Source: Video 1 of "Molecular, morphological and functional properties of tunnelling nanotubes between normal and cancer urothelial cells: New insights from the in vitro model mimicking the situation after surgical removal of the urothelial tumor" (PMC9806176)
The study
The authors compare tunnelling nanotubes (TNTs), thin membranous tubes connecting cells, in cultured normal porcine urothelial (NPU) cells and the human bladder cancer line T24, including their mechanical properties.

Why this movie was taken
It shows one pulling test on a TNT of living NPU cells at 37 °C. The image is unstained transmitted light, one panel, 60× water objective. Silica beads, 1.5 µm across and coated with anti-integrin beta 1 antibody, were added to the cells. In the protocol, one bead is trapped with a 1064 nm laser, held on the tube for 30 s to adhere, then retracted at 1 µm/s perpendicular to the tube by moving the piezo stage, so the view can shift relative to the trap. Maximum force is about 110 pN. No clock or scale bar is visible; the frame interval is not given, and many frames are duplicates.

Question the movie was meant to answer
How does a TNT of NPU cells respond to a sideways pull by a bead?

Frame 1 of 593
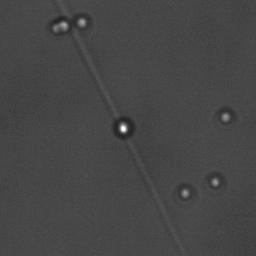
A tunnelling nanotube of normal urothelial cells probably spans the gap between two cells that lie outside the view, and it is under enough tension to run nearly straight on both sides of the bead sitting on it. Such a tube is a narrow extension of plasma membrane around cytoplasm. In fixed cultures of these same porcine cells, nanotubes contain actin, and about three quarters also carry microtubules together with keratin filaments (PMC6244236). Resistance to bending and stretching should come from membrane tension, the cytoskeleton inside and the anchorage at each cell, none of which this unstained image can separate.

The bead on the tube is probably the trapped one, since it lies on the tube's line and looks different from the loose beads, perhaps because it sits at another height. Its antibody should bind integrin beta 1 in the tube membrane, giving the laser a handle. A sideways pull will test whether the tube bends as a taut cable, yields a thin membrane tether at the bead, or lets go.

For now the tube shows no kink at the bead, so there is no visible sideways load; the bead is probably still adhering, though one frame cannot prove a bond. The beads flanking the tube farther along may also touch it.

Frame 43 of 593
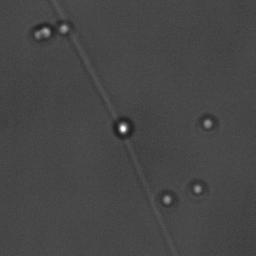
The pull has begun, and the tube is now carrying a sideways load through its bond to the bead. After a brief pause the loose beads drift steadily together, almost at right angles to the tube, while the central bead stays still. This confirms that it is the trapped one and that the stage is carrying the cells away from it. The tube stays with the bead and shifts much less than the loose beads even at the edges of view, so it is being pulled aside along a long stretch.

A shallow bend has appeared at the bead, the two arms meeting there like a string plucked at its middle. Tension in the arms, from membrane and probably internal cytoskeleton, would oppose the pull. No membrane tether is visible between bead and tube, so adhesion, presumably through integrin beta 1, is holding.

The upper loose beads slide past the tube, so my suggestion that they might be attached looks wrong; they probably lie at another height.

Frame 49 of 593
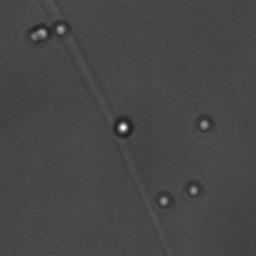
The tube has given ground at the bead without letting go, in a quick slip or pivot followed by renewed holding. Early in the interval, within about two frames, it shifts from beneath the bead's centre to its flank, outpacing the loose beads that mark the cells' movement, so it springs part of the way back toward its original line. After that it hardly moves while the loose beads drift on, and the shallow bend remains, so the bead still seems to carry sideways load.

The tube also turns broader and fainter as it shifts, which is probably a change of height taking it out of focus rather than swelling. In the same step the trapped bead's image jumps by less than 0.1 µm, mostly along the tube, so the bead may have shed some load, although the tube leaving its centre could also alter its image. Together these suggest that the bead rolled or the tube swung around it, with tension in the arms driving the motion as the load grew. The offset stays within about a bead radius, so a short membrane tether, or partial peeling of integrin bonds, could be hidden beside the bead; none can be seen.

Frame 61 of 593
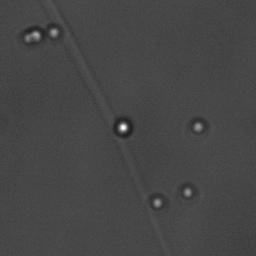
The nanotube is holding at the bead and loading up like a plucked string, with no further slip. The loose beads, marking the cells' movement, drift on steadily by about 0.6 µm. The tube stays at the trapped bead's flank, edging back under it by less than 0.1 µm. Farther out, the lower arm follows the cells by only a small fraction of their drift and the upper arm hardly at all, yet the bend at the bead deepens slightly. Since the arms lag the cells even at the edges of view, the deflection extends well beyond them, toward the cell anchorages.

At so shallow an angle the tube needs to lengthen very little, so existing tension could supply most of the resistance. Any extra length could come from elastic stretch or membrane drawn from the cell bodies; these frames cannot separate them. The bead shows no resolvable displacement in the trap, so the load is probably still modest.

The nearly steady offset suggests that the remaining adhesion, probably integrin-mediated, has settled after the earlier slip. No membrane tether is visible.

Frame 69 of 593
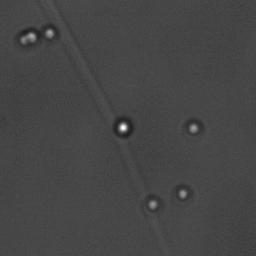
The nanotube keeps holding at the bead under slowly rising sideways load, with no new slip. The loose beads show the cells moving on by a little under a third of a bead's width, while the tube at the trapped bead stays on the same flank. Farther out the arms follow by only part of that distance, so the bend deepens very slightly. That is how a tensed cable anchored well beyond the view would behave. A tube fed membrane from the cell bodies at steady tension would stay just as straight, so the straight arms show that tension persists but not where any extra length comes from.

The lower arm is fainter and broader than before, most likely because it has shifted in height, so its width says nothing about stretch or thinning. One loose bead now overlaps this arm, yet neither its drift nor the tube's line is visibly disturbed. It probably passes at another height, leaving the trapped bead as the only evident point of load in view. The trapped bead still shows no displacement, and no membrane tether is visible.

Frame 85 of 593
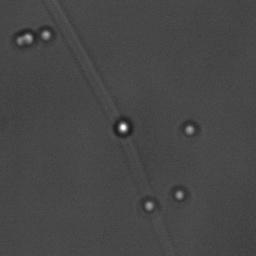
The nanotube is still held at the bead but not fixed in place on it: it flips abruptly from the trapped bead's flank back beneath its centre. The loose beads drift on for nearly half the interval, then stop, so the pull has paused. Near the end of the interval, during this pause, the whole visible tube shifts by about half a micrometre within about two frames, against the earlier drift, roughly undoing the first slip. My earlier view that the contact had settled now looks wrong.

Tension alone should draw the tube back toward the cells' side, yet it moves the other way. So fast a step at the bead does not look like slow yielding of anchors or steady membrane supply. The bead may have rolled, or the tube pivoted around it between two resting positions, helped perhaps by new integrin contacts. The tube also broadens, so it has probably changed height, which could itself displace its image somewhat; both arms shift almost in parallel, so a cause beyond the view is not excluded.

The shallow bend persists and both arms stay straight, so the tube remains under tension; no membrane tether is visible.

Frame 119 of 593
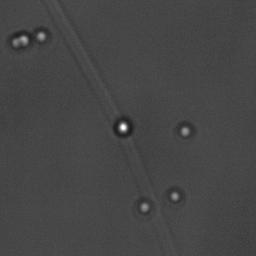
The nanotube first holds a nearly constant sideways load, then takes up a small extra pull without slipping or letting go. The loose beads show the cells at rest for about three quarters of the interval, then moving on in the original direction by roughly a quarter to a third of a bead's width. During the rest the shallow bend persists and both arms stay straight, so the tube keeps some tension. The outer lower arm eases away from the cells' side by about 0.1 µm and the bend opens by less than a degree, so slight relaxation is possible. The abrupt sideways shift noted before does not repeat.

When the cells move again, the tube stays beneath the trapped bead and its arms barely follow, so much of the movement must be accommodated beyond the view. Slight elastic stretch or membrane drawn from the cell bodies could supply the extra length. The loose bead over the lower arm slides off its line without dragging it, supporting the view that it was never attached.

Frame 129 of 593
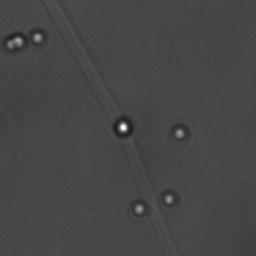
The nanotube is still holding at the bead, and it accommodates more pull without visibly bending further. The loose beads show the cells moving on steadily in the same direction by about a third of a bead's width, yet the tube stays beneath the unmoved trapped bead. Both arms remain straight and almost in place, even at the edges of view, with no slip and no visible membrane tether.

This sharpens the question of where the movement is absorbed. Fixed, nearby anchors would draw the outer arms along and deepen the bend, as happened faintly earlier in the pull. Now any such change is too small to resolve, so either the anchors lie far away, making the added angle tiny, or the tube is yielding beyond the view, perhaps with membrane fed in from a cell body. Since the arms do not slacken, any such supply probably keeps tension up rather than releasing it.

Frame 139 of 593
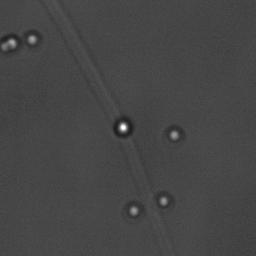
The nanotube goes on resisting the pull through its bond to the bead, with no slip, release or visible membrane tether. The loose beads show the cells carried on steadily by about another third of a bead's width, while the trapped bead stays still with the tube beneath it. Away from the bead, both arms now seem to edge the same way as the cells by only a fraction of that distance, close to the limit of what can be resolved, so the bend may deepen very slightly.

That faint following fits a tensed tube anchored well beyond the view, and slightly weakens the idea that yielding out there absorbs all the movement. Some membrane supply from the cell bodies remains possible, but it is not releasing tension enough to let either arm sag. The near-stationary bead also gives no sign that the load approaches the trap's limit, although its small displacements could be missed here.

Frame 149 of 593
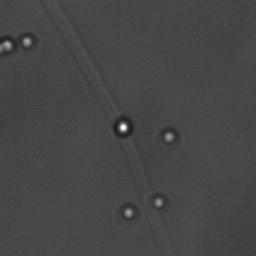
The nanotube still bears the sideways load at the bead, with no slip, release or membrane tether visible. The loose beads show the cells carried steadily on by roughly a third of a bead's width, while the trapped bead stays still and the tube remains beneath it. The arms stay straight, and the slight following I suggested last time continues: their outer parts edge after the cells by about a tenth of the cells' movement, and the bend deepens by just under a degree.

With fixed anchors and a stationary contact, each arm should pivot about the bead. For the pivot to be this small, the anchors would have to lie several times farther away than the edge of view. Otherwise the tube or its attachments must be giving way out there, perhaps with membrane supplied by the cells. Both remain possible, and the straight arms show only that some tension persists. One loose bead nears the lower arm without visibly disturbing it, so the trapped bead remains the only evident load point.

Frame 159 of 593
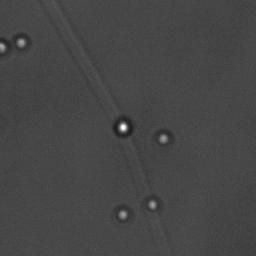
The nanotube still holds the sideways load at the bead and bends slightly further, with no slip, release or visible membrane tether. The loose beads show the cells carried steadily on by about another third of a bead's width, while the trapped bead stays still above the tube. Both arms remain straight and swing a little about the bead, the lower one by more than the upper, so the turn rises by about a degree. Distant anchors and yielding beyond the view both remain possible.

The loose bead that was nearing the lower arm now overlaps its line, and neither the tube's course nor the bead's drift is disturbed. These beads probably carry the same anti-integrin coating, so the lack of capture suggests that the tube hangs free at another height, as optical sections of these same cells have shown for nanotubes (PMC6244236). A suspended arm would pass its load along to the cell anchorages instead of sharing it with the surface beneath, which fits a deflection extending beyond the view.

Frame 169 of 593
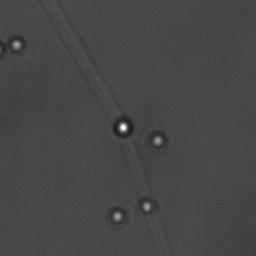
The nanotube keeps carrying the sideways load at the bead, again without slip, release or visible membrane tether. The loose beads show the cells moving on steadily by about another third of a bead's width, and about two widths in all since the pause. The trapped bead stays still with the tube beneath it. The outer lower arm follows by roughly a third of the cells' movement, while the upper arm hardly shifts.

The arms now meet with a turn of only about twelve degrees. For a flexible tensed cable, the sideways force at such a bend is about a fifth of the tension along it, so the bead and its bond, probably through integrin, feel only a small part of the tube's tension. That helps explain why the adhesion survives.

The loose bead crosses the middle of the lower arm without dragging it, further supporting separation in height.

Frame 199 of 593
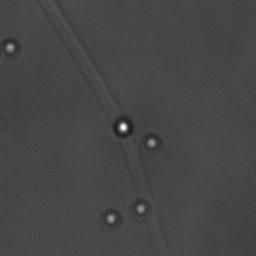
The nanotube takes the pull as two small steps with a hold between them, and neither breaks its bond to the bead. The loose beads show the cells moving on early in the interval, resting for about half of it, then starting again in the same direction, in all by about a third of a bead's width. The trapped bead stays still above the tube throughout, and no membrane tether appears.

During the rest the bend neither opens nor sags in any lasting way. With bead and anchors fixed, however, geometry sets the shape, so I was too firm earlier in reading straight arms as unchanged tension: membrane flow or cytoskeletal rearrangement could lower it unseen while the tube stays taut. Trap displacement would reveal that, but none is resolvable.

By the end, both outer arms seem to lie slightly toward the cells' side, by less than the cells moved, consistent with a marginally deeper bend and load passed toward the anchors.

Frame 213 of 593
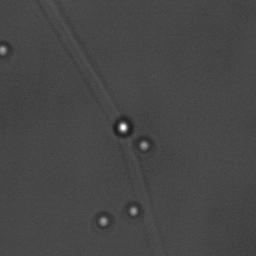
The nanotube is bending more sharply at the bead as sideways load grows, and the bond, probably through integrin, is still holding. The loose beads show the cells moving on steadily by about half a bead's width, while the trapped bead stays still and the tube beneath it shifts toward the cells by little more than 0.1 µm, perhaps a first slight yielding of the contact.

The lower arm now pivots more clearly than before. At the edge of view it follows the cells by roughly two thirds of their movement; the upper arm follows by much less. That is how a taut tube with a fairly firm anchor would swing. It weakens my earlier suggestions that the anchors must be several times farther away or that yielding beyond the view absorbs nearly everything, at least on the lower side.

The arms now turn by roughly fifteen degrees, so the sideways force should be about a quarter of the tube's tension. The extra length needed remains small, and elastic stretch or membrane drawn from the cells could supply it. No membrane tether is visible.

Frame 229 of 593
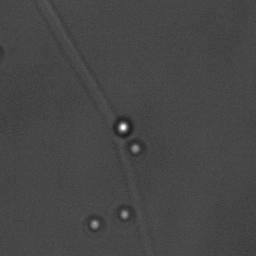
The nanotube has held for most of this interval, with its contact edging slightly toward the cells, and has then given ground at the bead in one quick slip or pivot, without coming free. The loose beads show the cells moving on steadily by about half a bead's width. Near the end, within about two frames, the whole visible tube jumps toward the cells by roughly a third of a bead's width, much faster than those beads and by about the same amount in both arms. It now passes along the trapped bead's flank rather than beneath its centre.

That direction is the one tension would drive, so the tube has probably recoiled slightly as integrin bonds peeled or the bead rolled. A nearly parallel jump fits anchors well beyond the view. The lower arm also looks narrower, so a height change may contribute. The turn of just over fifteen degrees persists, so much of the load probably remains; complete detachment should have let the tube straighten.

A short membrane tether could be hidden beside the bead, but none is visible. The trapped bead does not visibly jump, so the force released must be small compared with what the trap can resist.

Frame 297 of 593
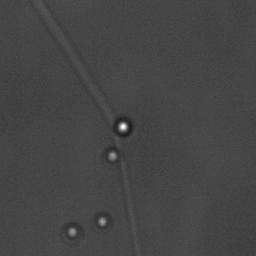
The nanotube takes a larger pull as a taut line hinged at the bead, without another slip. The loose beads show the cells moving about a bead's width, resting, then moving on in the same direction, by about 2.2 µm in all. The tube stays at the trapped bead's flank, while at the edge of view the lower arm follows by a little under half the cells' movement and the upper by only about a fifth. This strengthens the case for a firm anchor on the lower side, perhaps two to three times farther from the bead than the edge of view; the upper side follows too little to say the same.

The turn at the bead has grown from about sixteen to just over twenty degrees, so the sideways force is now over a third of the tube's tension. Equal arms at this bend need only about two percent extra length, available from elastic stretch or membrane from the cells. During the rest the lower arm holds still, but the upper arm eases away from the cells' side by about 0.1 µm. That suggests slight yielding on the upper side beyond the view.

The loose bead crossing the lower arm keeps its spacing from its neighbours, so the tube did not capture it. No membrane tether is visible, and the trapped bead is not visibly displaced.

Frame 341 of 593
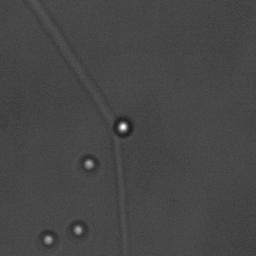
The nanotube continues to load as a tense line pinned at the bead, now bent by about thirty degrees with no slip, release or visible membrane tether. The loose beads show the cells moving on without pause by about one and a half bead widths, while the tube stays at the flank of the unmoved trapped bead. At the edge of view the lower arm follows by a little over half that movement and the upper by only about a fifth, so the upper anchor is probably farther from the bead or yielding more.

The sideways force should now be about half the tube's tension, and equal arms would need between three and four percent extra length, which still does not demand a large membrane supply. Both arms run straight almost up to the bead, so tension outweighs bending stiffness at that scale. This argues against a thick, rigid cytoskeletal bundle inside, though not against a thin core. The loose bead has cleared the lower arm undisturbed.

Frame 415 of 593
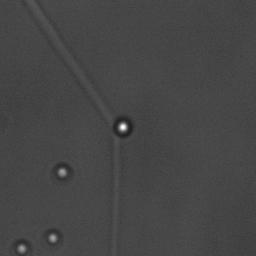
The nanotube takes another pull and bends to roughly thirty-five degrees, without a slip, release or visible membrane tether. The loose beads show the cells moving, resting for about a third of the interval, then moving on, by a little over one and a half bead widths in all. During the rest the lower arm holds still, but the upper arm drifts back from the cells' side by 0.1 to 0.2 µm, as it did in the previous rest. The bend deepens again when movement resumes, so the deflection mostly follows the imposed displacement, with a little creep on the upper side.

At the edge of view the lower arm follows by a little under half the cells' movement, but the upper by only about a sixth or less. The back-drift favours yielding on that side, through the upper anchorage or membrane feeding in, although the anchor may also simply be farther away.

The sideways force should now be about 0.6 of the tube's tension. Since the trap still holds the bead and tops out near 110 pN, that tension is below about 180 pN and may be far lower. Equal arms would need roughly five percent extra length, still within reach of modest stretch or membrane supply.

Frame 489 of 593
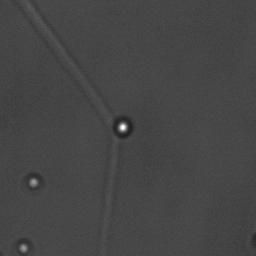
The nanotube goes on stretching as a taut line held at one point, and its bend reaches just over forty degrees without slip, release or visible membrane tether. The loose beads show the cells moving on by nearly two bead widths, with a short rest midway. During it the lower arm stays put, while the outer upper arm again eases back from the cells' side by about 0.1 µm, opening the bend very slightly.

The lower arm again does most of the swinging, following the cells at the edge of view by nearly two fifths of their movement against roughly a sixth for the upper arm, so the difference beyond the view persists. The line halving the angle between the arms lies nearly along the cells' path. With similar tension in both arms, the bond, probably through integrin, would feel an almost purely sideways pull and little force to slide along the tube.

The sideways force should now be about 0.7 of the tension, so with the bead still trapped, tension is below about 150 pN. The tube would need between seven and eight percent extra length, making some membrane supply from the cells more plausible, though stretch could still suffice.

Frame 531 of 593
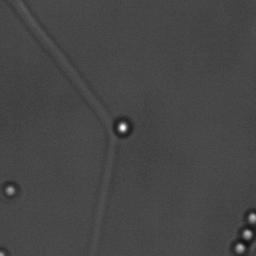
The nanotube is still bearing the pull, but its contact at the bead now seems to be giving ground slowly. The loose beads show the cells moving on without pause by about one and a half bead widths. Meanwhile the bend creeps outward from the trapped bead by perhaps a sixth of a bead's width and looks slightly rounder. Late in the interval the bead's image also begins to shift, by only about 0.05 µm, so the load on the trap is probably rising.

No jump of the tube is seen, unlike the earlier slips, so gradual peeling of integrin bonds, bead rolling or a short membrane tether hidden at the bead are all possible; a rounder bend could also mean that several bonds share the load. The blurred outline makes this tentative.

Both arms stay straight farther out and turn by nearly fifty degrees. The sideways force is therefore about 0.8 of the tension, which, with the bead still trapped, is below about 135 pN. Equal arms would need nearly ten percent extra length, so membrane supply from the cells becomes a little more plausible, though elastic stretch is not excluded.

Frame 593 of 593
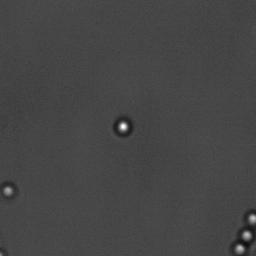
The nanotube comes free of the bead and recoils toward its original line, apparently intact. The loose beads stop early in the interval, and only two or three frames later, with the tube held at its greatest deflection, the contact fails. The trapped bead springs back by nearly 0.1 µm within a frame, so it had carried real but small load. No tether is visible, which supports loss of adhesion, perhaps after gradual integrin peeling; a thin tether could have snapped unseen.

The kink opens into a bow that starts at the bead and reaches the edges of view a couple of frames later. The tube crosses nearly three bead widths in about four frames, then sweeps on ever more slowly, continuous wherever visible, with a faint residual kink, until it leaves view. Its retreat grows roughly as the square root of time, as expected of a tensed line straightening against friction between distant anchors.

If the stage moved at 1 µm/s, the visible recoil lasts about a second or two. Water drag alone would then imply tension of only around 1 pN, far below the limit set by the trap. Either tension really was low, or extra friction slowed the tube, for example from internal viscosity, the cytoskeleton or membrane flowing back into the cells. Full recovery lies beyond the view.

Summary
A nanotube of normal porcine urothelial cells behaves here as a tensed line between anchors outside the view. Nanotubes of these cells contain actin and mostly also microtubules and keratin filaments (PMC6244236). The frame interval is unknown, so times are frame numbers. At frame 1 the tube runs nearly straight beneath the trapped bead. The stage then carries the cells sideways in six equal steps of about 3.5 µm, with rests between, about 21 µm in all by frame 534. The tube bends at the bead, held probably through integrin beta 1. It jumps to the bead's flank at frames 44–45, back beneath its centre at 84–85 during a rest, and to the flank again at 228–229, yet holds. The turn grows from about twelve degrees (frame 169) to just over twenty (297), about thirty-five (415) and nearly fifty (531), while both arms stay straight. The bend creeps slightly from the bead before frame 531. The contact fails at frames 536–537, just after the last step ends; the tube recoils as a continuous bow and leaves the view, while the bead springs back slightly and stays trapped.

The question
Partly answered. The nanotube responds by bending into two straight arms meeting at the bead, deepening with each step, and it recoils without visible breakage once the contact fails. Tension therefore dominates bending stiffness, and this pull ends at the contact, not in the tube. Equal arms would need nearly ten percent extra length by frame 531, but elastic stretch and membrane supply remain inseparable. No force trace is shown. The trap's maximum caps tension below about 135 pN, but the bead's spring-back of only about 0.1 µm and the slow recoil suggest that it was much lower. With at most 110 pN for about 20 µm of sideways displacement, this tube is far more compliant than the 79 pN/µm measured for nanotubes of HEK293 cells (PMC9551289), perhaps because it is longer. The ends and full recovery lie outside the view, and integrin's role was not tested.

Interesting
First, the recoil slows roughly as the square root of time, as a tensed line straightening against friction should. At 1 µm/s stage speed, water drag alone would imply tension near 1 pN; internal viscosity, or membrane flow could hide more. Confidence is moderate for the time course and low for the tension; timestamped recoils with a calibrated trap, with and without actin disruption, would test this.

Second, at the edge of view the lower arm follows the cells much more than the upper (nearly two fifths against a sixth, frames 415–489). In the last three rests the upper arm also eases back from the cells' side by about 0.1 µm or slightly more while the lower stays still, so the upper side may be yielding or drawing in membrane, besides possibly having a farther anchor. The asymmetry is fairly certain, its cause is not; wide-field imaging with bleached membrane marks could decide.

Third, the contact switches abruptly between two positions on the bead, once against the pull's tension, then seems to creep before release. The bead may roll or the tube pivot around it as integrin bonds peel and re-form, though a hidden tether or a height change could contribute. Confidence is high for the abrupt jumps and low for the late creep and the mechanism. Force traces, membrane dye, and beads with less or control antibody would help.

